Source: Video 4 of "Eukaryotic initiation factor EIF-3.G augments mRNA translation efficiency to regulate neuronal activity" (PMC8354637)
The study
The authors work with C. elegans carrying a missense mutation, C130Y (allele ju807), that changes a cysteine in the zinc finger of EIF-3.G, a subunit of the eIF3 translation initiation complex. They study this mutation alone and together with acr-2(gf), a gain-of-function acetylcholine receptor subunit that overexcites the cholinergic motor neurons of the ventral cord. Behaviour is assessed by locomotion and by counting convulsions, defined as contractions that briefly shorten the body.

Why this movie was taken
It is one of four locomotion movies: wild type (Video 1), acr-2(gf) (Video 2), the double mutant (Video 3) and this one, the eif-3.G(C130Y) single mutant (strain CZ22197), which does not carry acr-2(gf). A worm is filmed on solid nematode growth media. Single greyscale panel; no fluorescent marker is mentioned. Worm stage, frame interval, playback speed and scale are not stated, and no clock or scale bar is visible in the first and last frames.

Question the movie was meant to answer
How does an animal carrying only the eif-3.G(C130Y) mutation move on a solid surface?

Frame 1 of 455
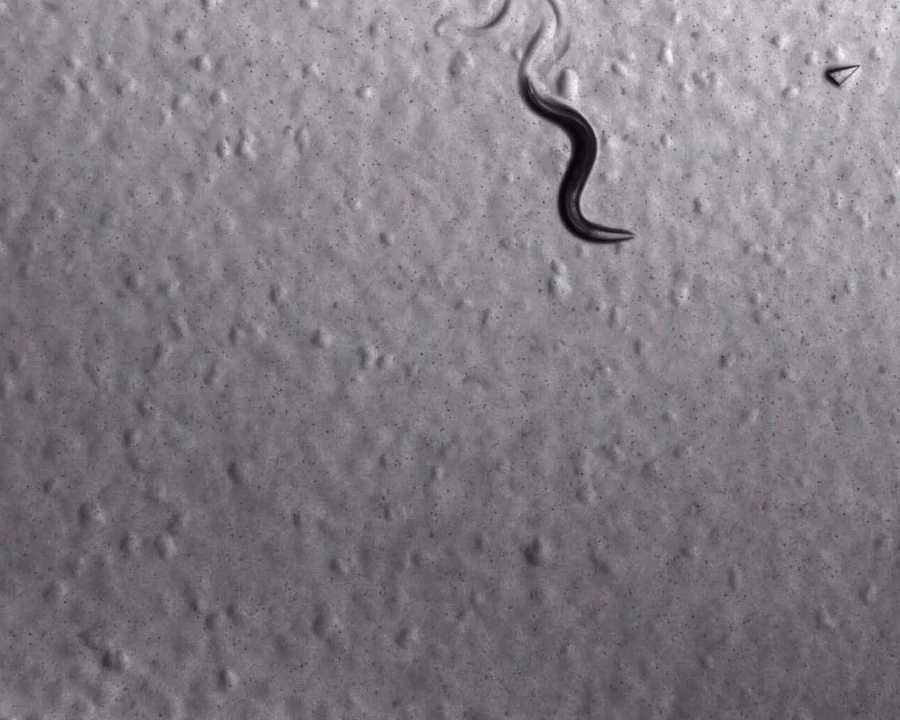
The worm crawls by passing bends along its body, driven by a motor circuit whose protein supply may depend on the mutated factor. Cholinergic motor neurons of the ventral cord excite body-wall muscle on one side, while GABAergic motor neurons relax the opposite side. From other work, B-type cholinergic neurons drive forward crawling and A-type drive backing. The pressurised body and cuticle turn this alternation into thrust against the agar. Overexcitation, as in acr-2(gf), makes muscles on both sides contract together and the body briefly shortens. EIF-3.G helps eIF3 load ribosomes onto mRNAs, so C130Y could alter which proteins these neurons make. Without acr-2(gf), this animal tests whether the mutation alone disturbs crawling, or leaves a basically working circuit.

At this moment the worm holds a smooth S-shape with bends alternating to opposite sides, so dorsal and ventral muscles are active in an ordered pattern rather than contracting together. Curving grooves in the surface lead up to its thin, tapering end, probably the tail; the opposite end, with a paler interior consistent with the pharynx, is probably the head. The animal has therefore probably been crawling forward, though one frame cannot show direction, speed or the absence of convulsions.

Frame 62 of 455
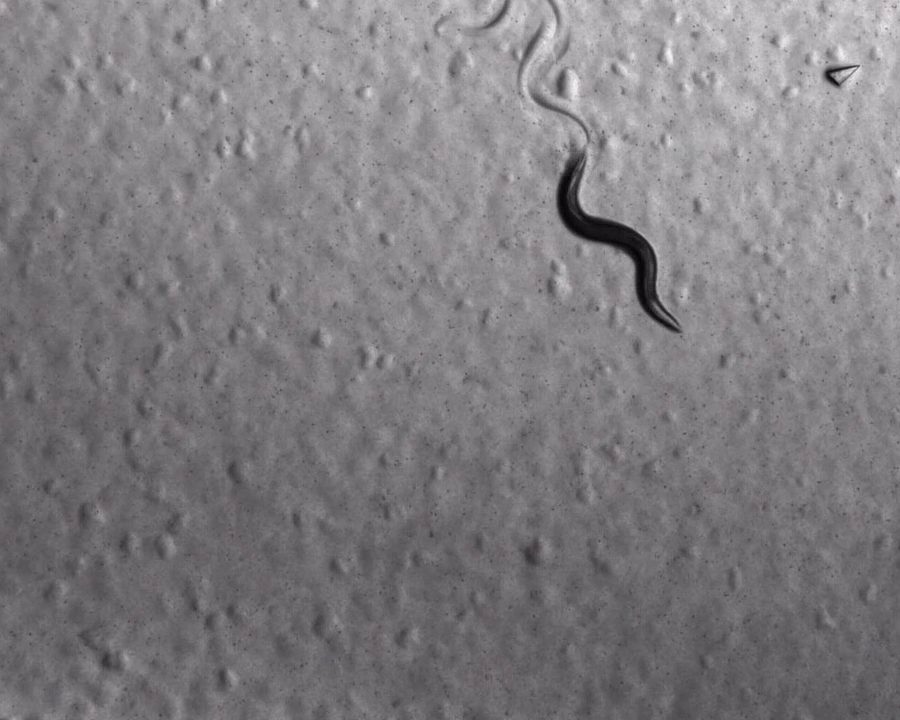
The mutant is crawling forward, its motor circuit starting bends at the head and passing them back along the body. The paler end leads and the tapering tail leaves a fresh groove behind it, confirming the earlier guess about head and tail. The head first swings to one side, adding a new bend, then begins to curve back the other way. The trunk follows this path: the bend that lay just behind the head now sits in the rear half of the body, almost unmoved relative to the agar. Such low slip means the muscle wave is turned efficiently into forward motion.

From other work, B-type cholinergic neurons sense bending of the region ahead and drive the same bend behind it; that coupling is probably working here. The worm advances about half its length without obvious shortening, so ordered dorsal–ventral alternation survives C130Y, although a very brief contraction could be missed.

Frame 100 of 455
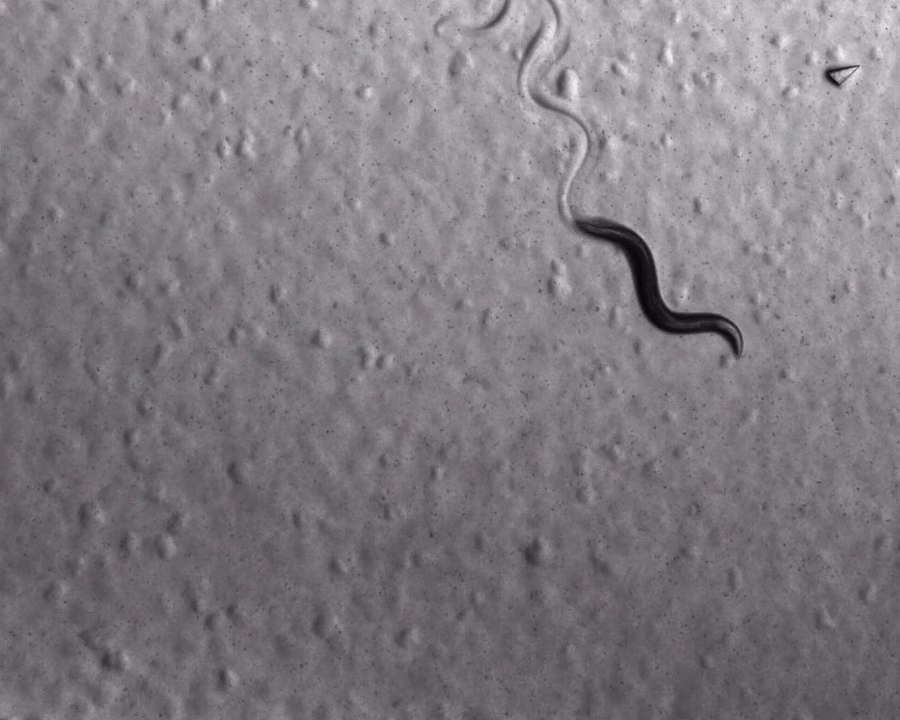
The mutant keeps crawling forward at a steady pace, advancing about a third of its length while its head completes another alternation. The worm gains a similar small distance in each new view; where it seems to stand still, the same picture is simply being repeated, so these moments are not pauses of the animal.

The head swings to one side, extends, then curls sharply to the other. From other work, head motor neurons such as SMD and RMD drive these swings and, with neck muscle, help set the path that the trunk follows; SMDD neurons also sense the stretch of head bending (PMC6010301). Here the new bend becomes established behind the head as the animal advances, while the tail follows the earlier track.

The wave therefore runs on without visible loss of dorsal–ventral alternation, and body length stays the same throughout, unlike a convulsion, in which muscles on both sides would shorten the body. The even advance gives no sign that C130Y weakens the forward drive.

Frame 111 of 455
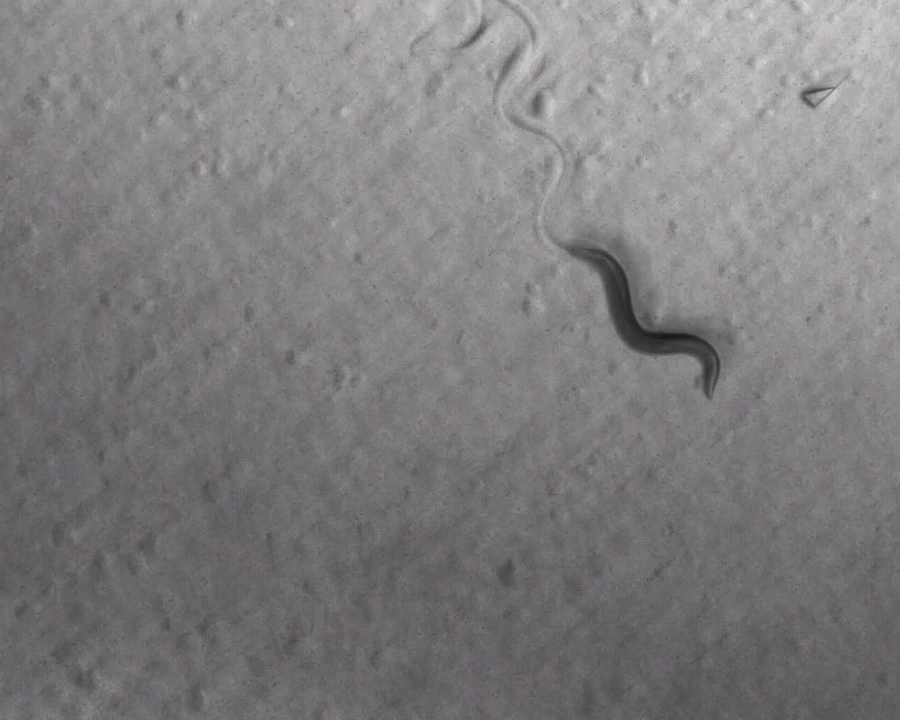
The mutant is still crawling forward, but it advances only about a tenth of its length over this short interval. Much of its apparent displacement is the whole field shifting, since the surface marks and old track move too. Measured against those marks, the mid-body bend stays almost fixed on the agar while the head pushes ahead and the tail draws along the existing groove. The body is therefore still sliding through its own wave with little slip.

The head's sharp curl has lengthened into a bend just behind the tip, and the trunk is beginning to enter it. This probably reflects neck and anterior body-wall muscle holding the bend on one side while the opposite side stays relaxed, as cholinergic excitation and GABAergic inhibition would normally arrange.

Body length shows no clear change, so there is no sign of a convulsion. The blur and faint shadow beside the body limit detection of a very small contraction.

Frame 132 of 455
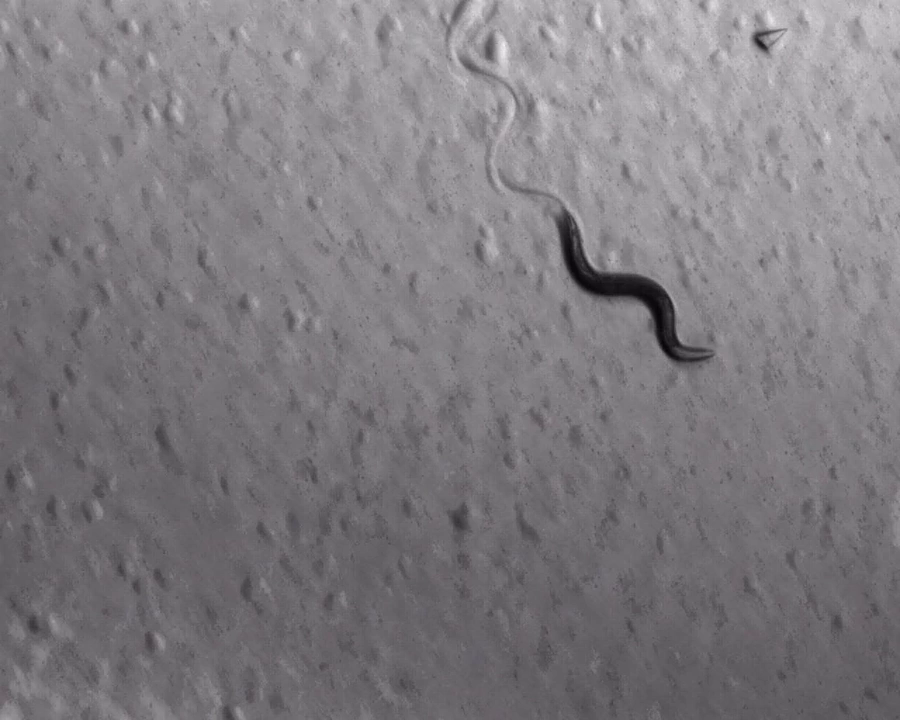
The mutant starts its next bend at the head while the bends already formed pass toward the tail, so the motor circuit completes another alternation in order. The head first straightens out of its curl and inches ahead, then turns to the opposite side as the worm pushes on. Overall the worm moves about a fifth of its length, judged against the surface marks, in keeping with its earlier pace.

The former head bend now lies in the anterior trunk and the mid-body bend in the rear half, both nearly unmoved on the agar, while the tail leaves a fresh curve in the groove. The switch probably reflects excitation passing from one side's neck muscles to the other's as the first side relaxes. A-type neurons presumably stay subordinate, since the worm does not back up.

Length shows no clear change, and the darker, crisper body reflects refocusing rather than contraction. C130Y therefore still permits smooth side-to-side switching here.

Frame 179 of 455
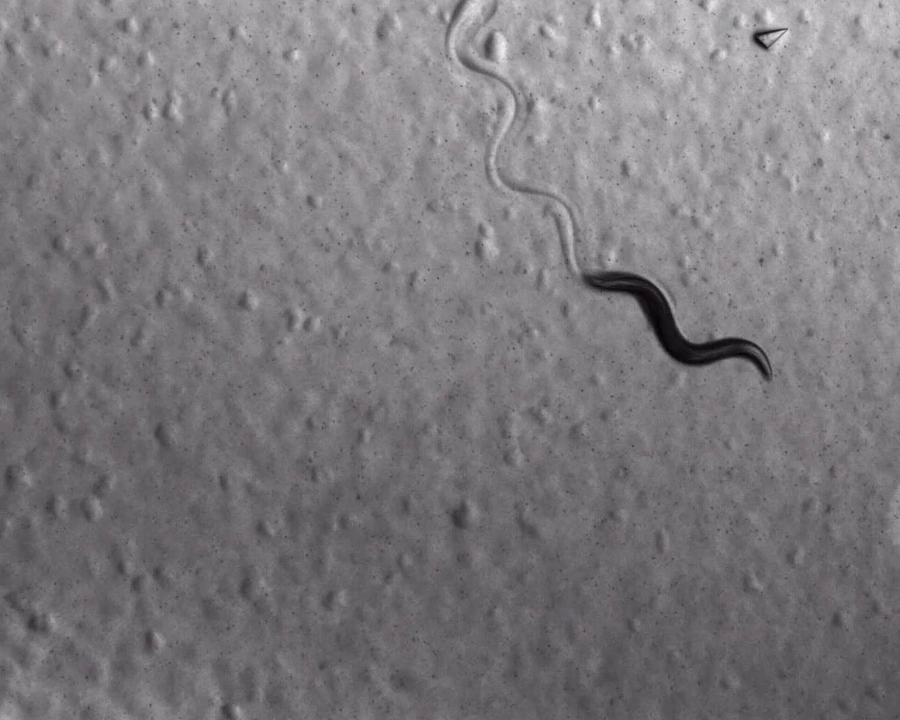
The mutant completes another half-cycle of its crawling wave, with the head circuit switching sides while the trunk carries the earlier bends rearward. The worm advances a little under a third of its length. The head extends further into the turn it had already begun, then reverses over the later part of the interval and ends hooked to the opposite side.

The bend that sat just behind the head stays put on the agar and is now near mid-body, while the tail has drawn up to the former rear bend, leaving its curve in the groove. One possible basis for the reversal is that stretch feedback and head motor-neuron activity end excitation on one side and release the other; this movie cannot test that.

The gain per new view varies, but small steps sit beside large ones and even out, as they would if the recording sampled a steady crawl at uneven moments. Body length is unchanged, unlike in a convulsion. The evidence for C130Y is still that bend generation and propagation remain intact.

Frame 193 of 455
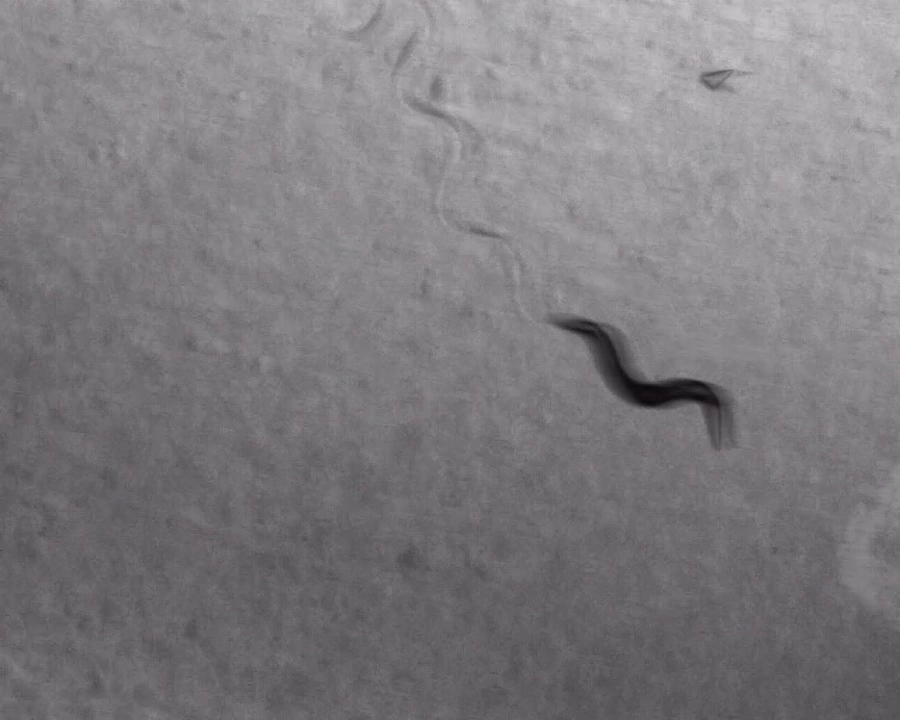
The mutant carries on the same half-cycle, deepening the bend it had just begun at the head and pushing forward into it. Most of its apparent displacement is the field moving; against the surface marks and old groove, the worm advances only about a tenth of its length. The head extends farther in the direction of its hook, leaving a sharper bend just behind it, while the tail draws slightly ahead along its track.

The neck muscles on the inside of this bend are probably still being excited, with GABAergic inhibition relaxing the opposite side, so the head has not yet switched back. The trunk keeps its alternating bends, as expected if each region is following the one ahead.

The body shows no clear shortening, so this sharp head bend looks like one-sided steering rather than the two-sided contraction of a convulsion. Motion blur makes bend depth and small slips uncertain, so this interval adds continuity rather than new evidence about C130Y.

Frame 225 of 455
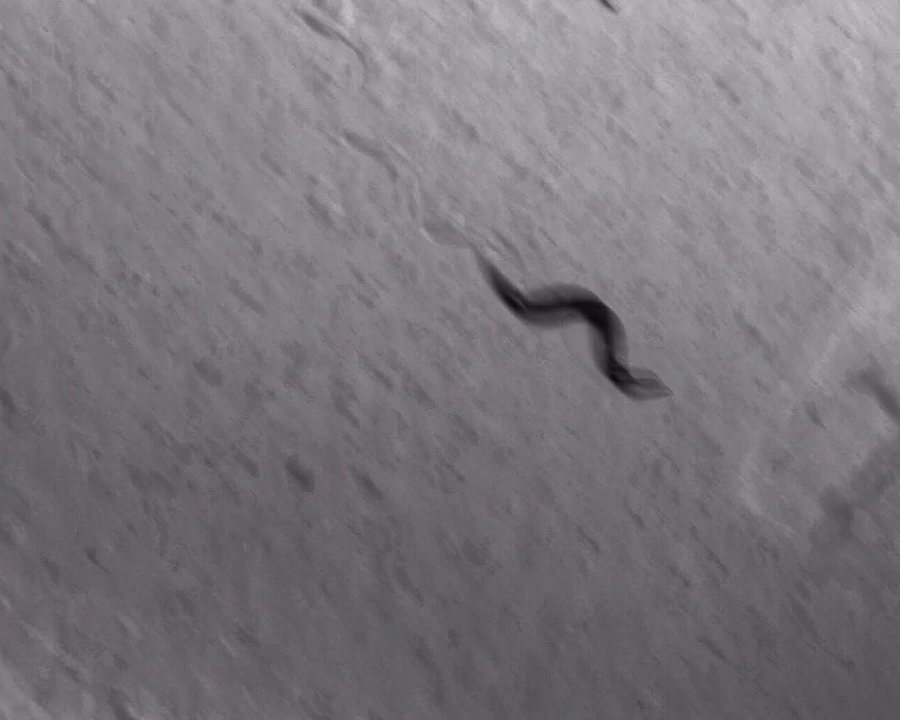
The mutant completes another head alternation, ending the bend that was still deepening in the last note and starting one on the opposite side. The head first extends along the old bend, then its tip turns, and it finishes hooked the other way. The worm meanwhile advances by roughly a fifth of its length, much less than its apparent displacement, because the field also shifts.

The bend behind the head stays nearly fixed on the agar and now lies in the front half of the trunk, while the former mid-body bend approaches the tail. The head circuit has thus probably moved excitation to the opposite neck muscles while the trunk still carries the earlier pattern. A groove beside the rear trunk suggests the tail cut slightly inside its track, so propulsion is efficient but not slip-free.

At its sharpest the body is evenly curved and unshortened, consistent with repeated alternation under C130Y without visible convulsion; motion blur elsewhere could hide a small contraction.

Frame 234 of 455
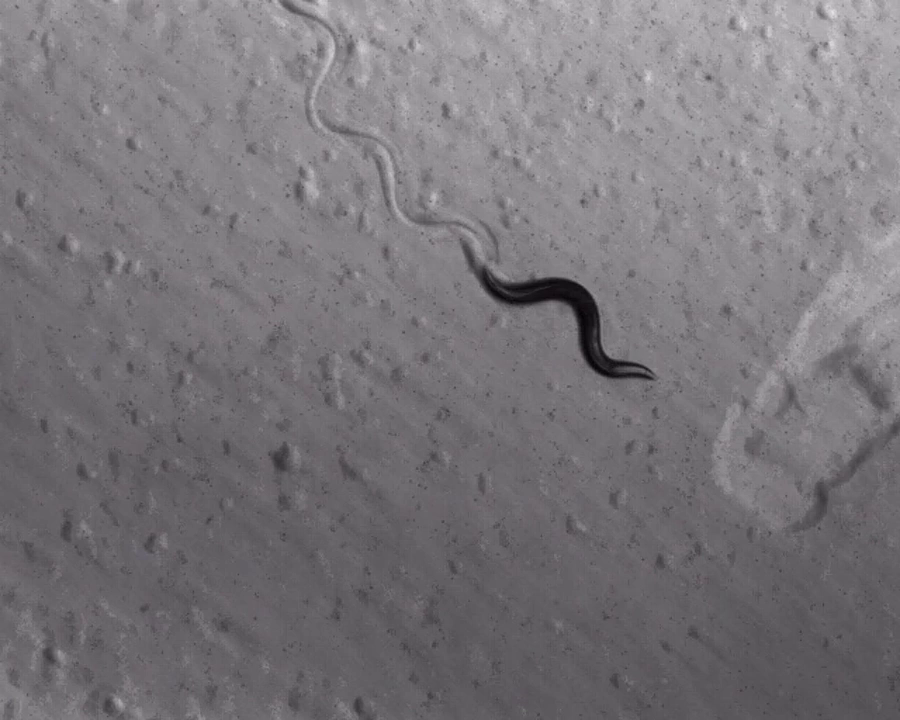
The mutant continues its crawling wave with a small step forward, of less than a tenth of its length, while the field shifts beneath it. The head has started to come out of the hook described in the last note: its bend now lies farther behind the tip, and the very tip angles back the other way, so the next head swing is just beginning. The trunk's alternating bends also sit slightly farther back along the body. Motion blur in the earlier view makes the exact step uncertain, but it fits the worm's usual pace.

The refocused view adds a record of earlier behaviour. The groove behind the worm runs through several fairly regular, unbroken waves, as expected if dorsal and ventral muscles have alternated repeatedly. Near the tail, a curved groove lies just outside the body's present path, supporting the earlier inference that the tail slipped inward there.

The body is smooth, with no visible shortening. Ordered bending therefore persists under C130Y, although a track cannot reveal past speed or rule out brief convulsions.

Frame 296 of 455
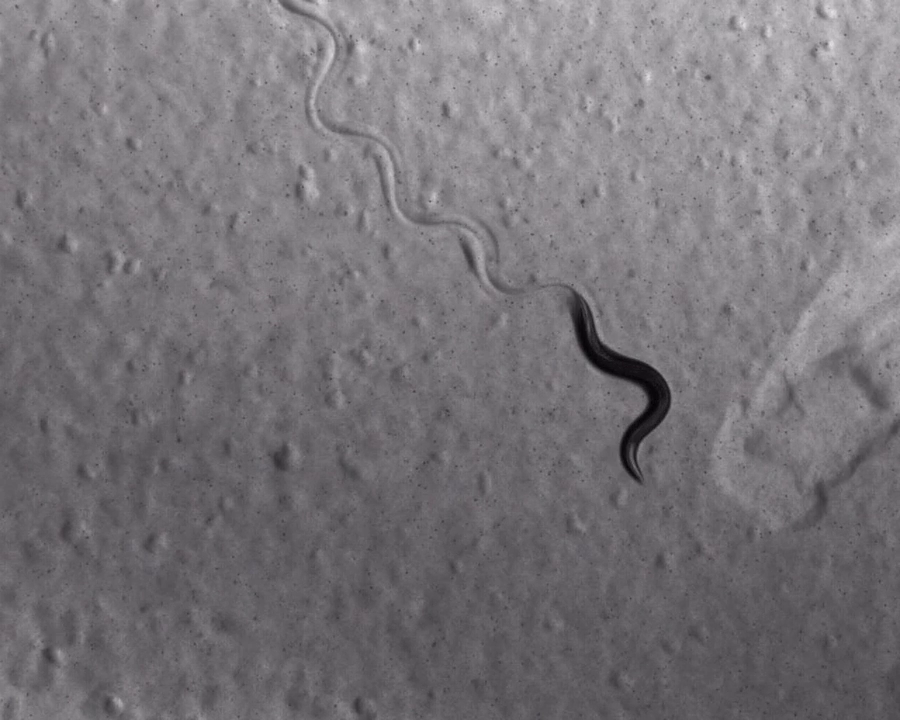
The mutant crawls on and makes a deep head swing that changes its course. The small tip angle noted earlier was the start of this swing. The head curls deeply to one side, then reverses late and ends angled the other way, while the worm advances about half its length at an even pace over a surface that now stays still.

The former neck bend stays nearly fixed on the agar and now lies in the rear half, and the old mid-body bend has reached the tail, which leaves a fresh groove. The former neck bend also flattens as it passes back, whereas the new bend stays deep. This imbalance between the two sides is what turns the worm's heading. Head motor neurons probably held excitation on one side longer, though the cause of the turn cannot be seen.

Length shows no clear change. C130Y therefore still allows steering without visible convulsion; the twin grooves left behind support the earlier tail slip.

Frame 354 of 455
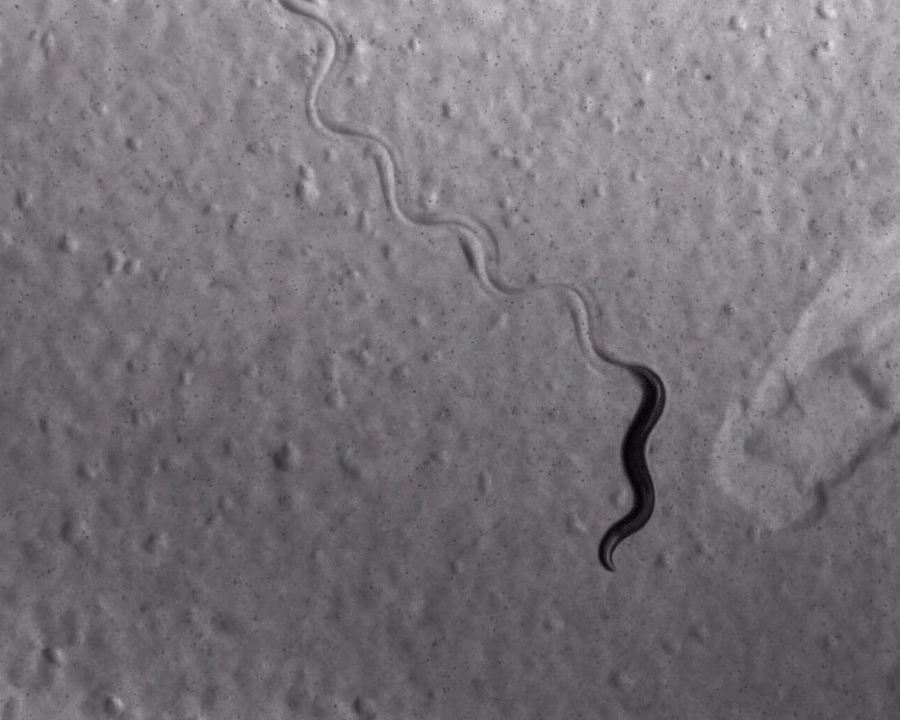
The mutant follows through on the turn it had just made, crawling on in the new direction as its head circuit switches sides twice more. The head extends and swings to the opposite side, the worm moves ahead with the head turned, and then the tip curls back. In all it advances about 40% of its length on a still surface, in small, fairly even steps.

The deep bend noted earlier stays almost fixed on the agar and now lies near the tail, still strongly curved. The following bends in the trunk are shallower, so the strong head swing shifted the body's heading without exaggerating the next bends. Neck-muscle drive was probably stronger or longer for that swing, then returned to a more even alternation.

Body length shows no clear change. One worm cannot show what is normal variation, but here the forward wave runs on uninterrupted after the turn under C130Y.

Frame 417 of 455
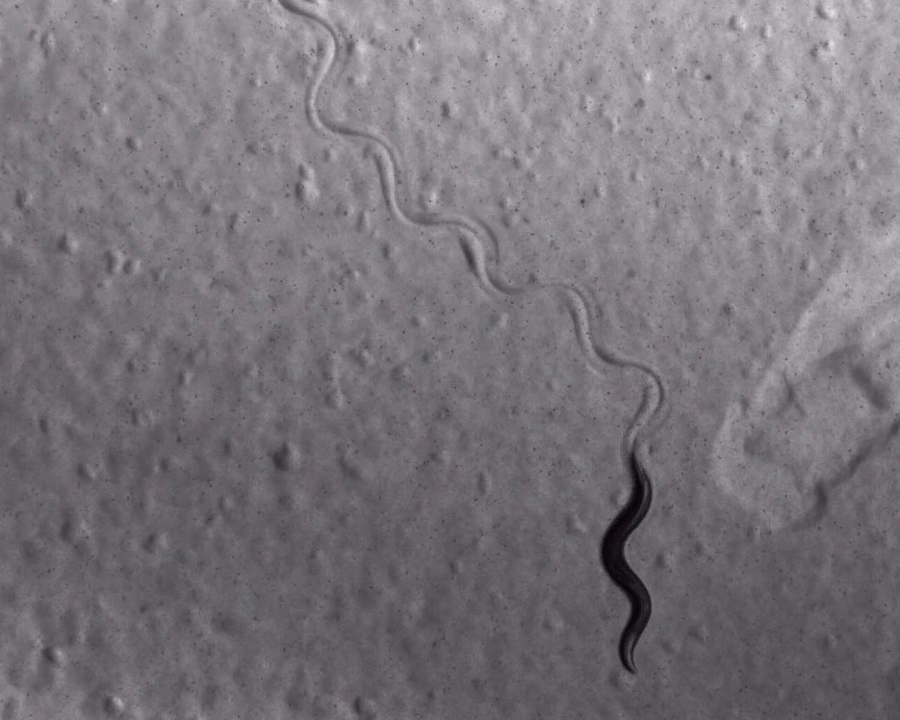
The mutant keeps its new heading while its head hooks sharply again, this time without turning the body. The head first deepens the bend its tip had begun, flexing as strongly as in the earlier steering swing. It then swings to the opposite side and ends with the tip angling back. In all the worm advances a little under half its length, at its usual pace.

The sharp neck bend stays nearly fixed on the agar and now lies at mid-body, but it has relaxed to about the depth of its neighbours, and the bend behind it has reached the rear. In the earlier turn, by contrast, the bend stayed deep as the trunk passed through it. A sharp head flexion alone therefore does not set the course; the heading seems to change only when the trunk keeps a bend deeper than the ones on the opposite side. Twin grooves where the tail left that turn suggest it cut inside again; probably the thin tail bends less strongly than the trunk ahead.

There is no clear shortening. Sustained, ordered crawling without visible convulsion therefore continues under C130Y.

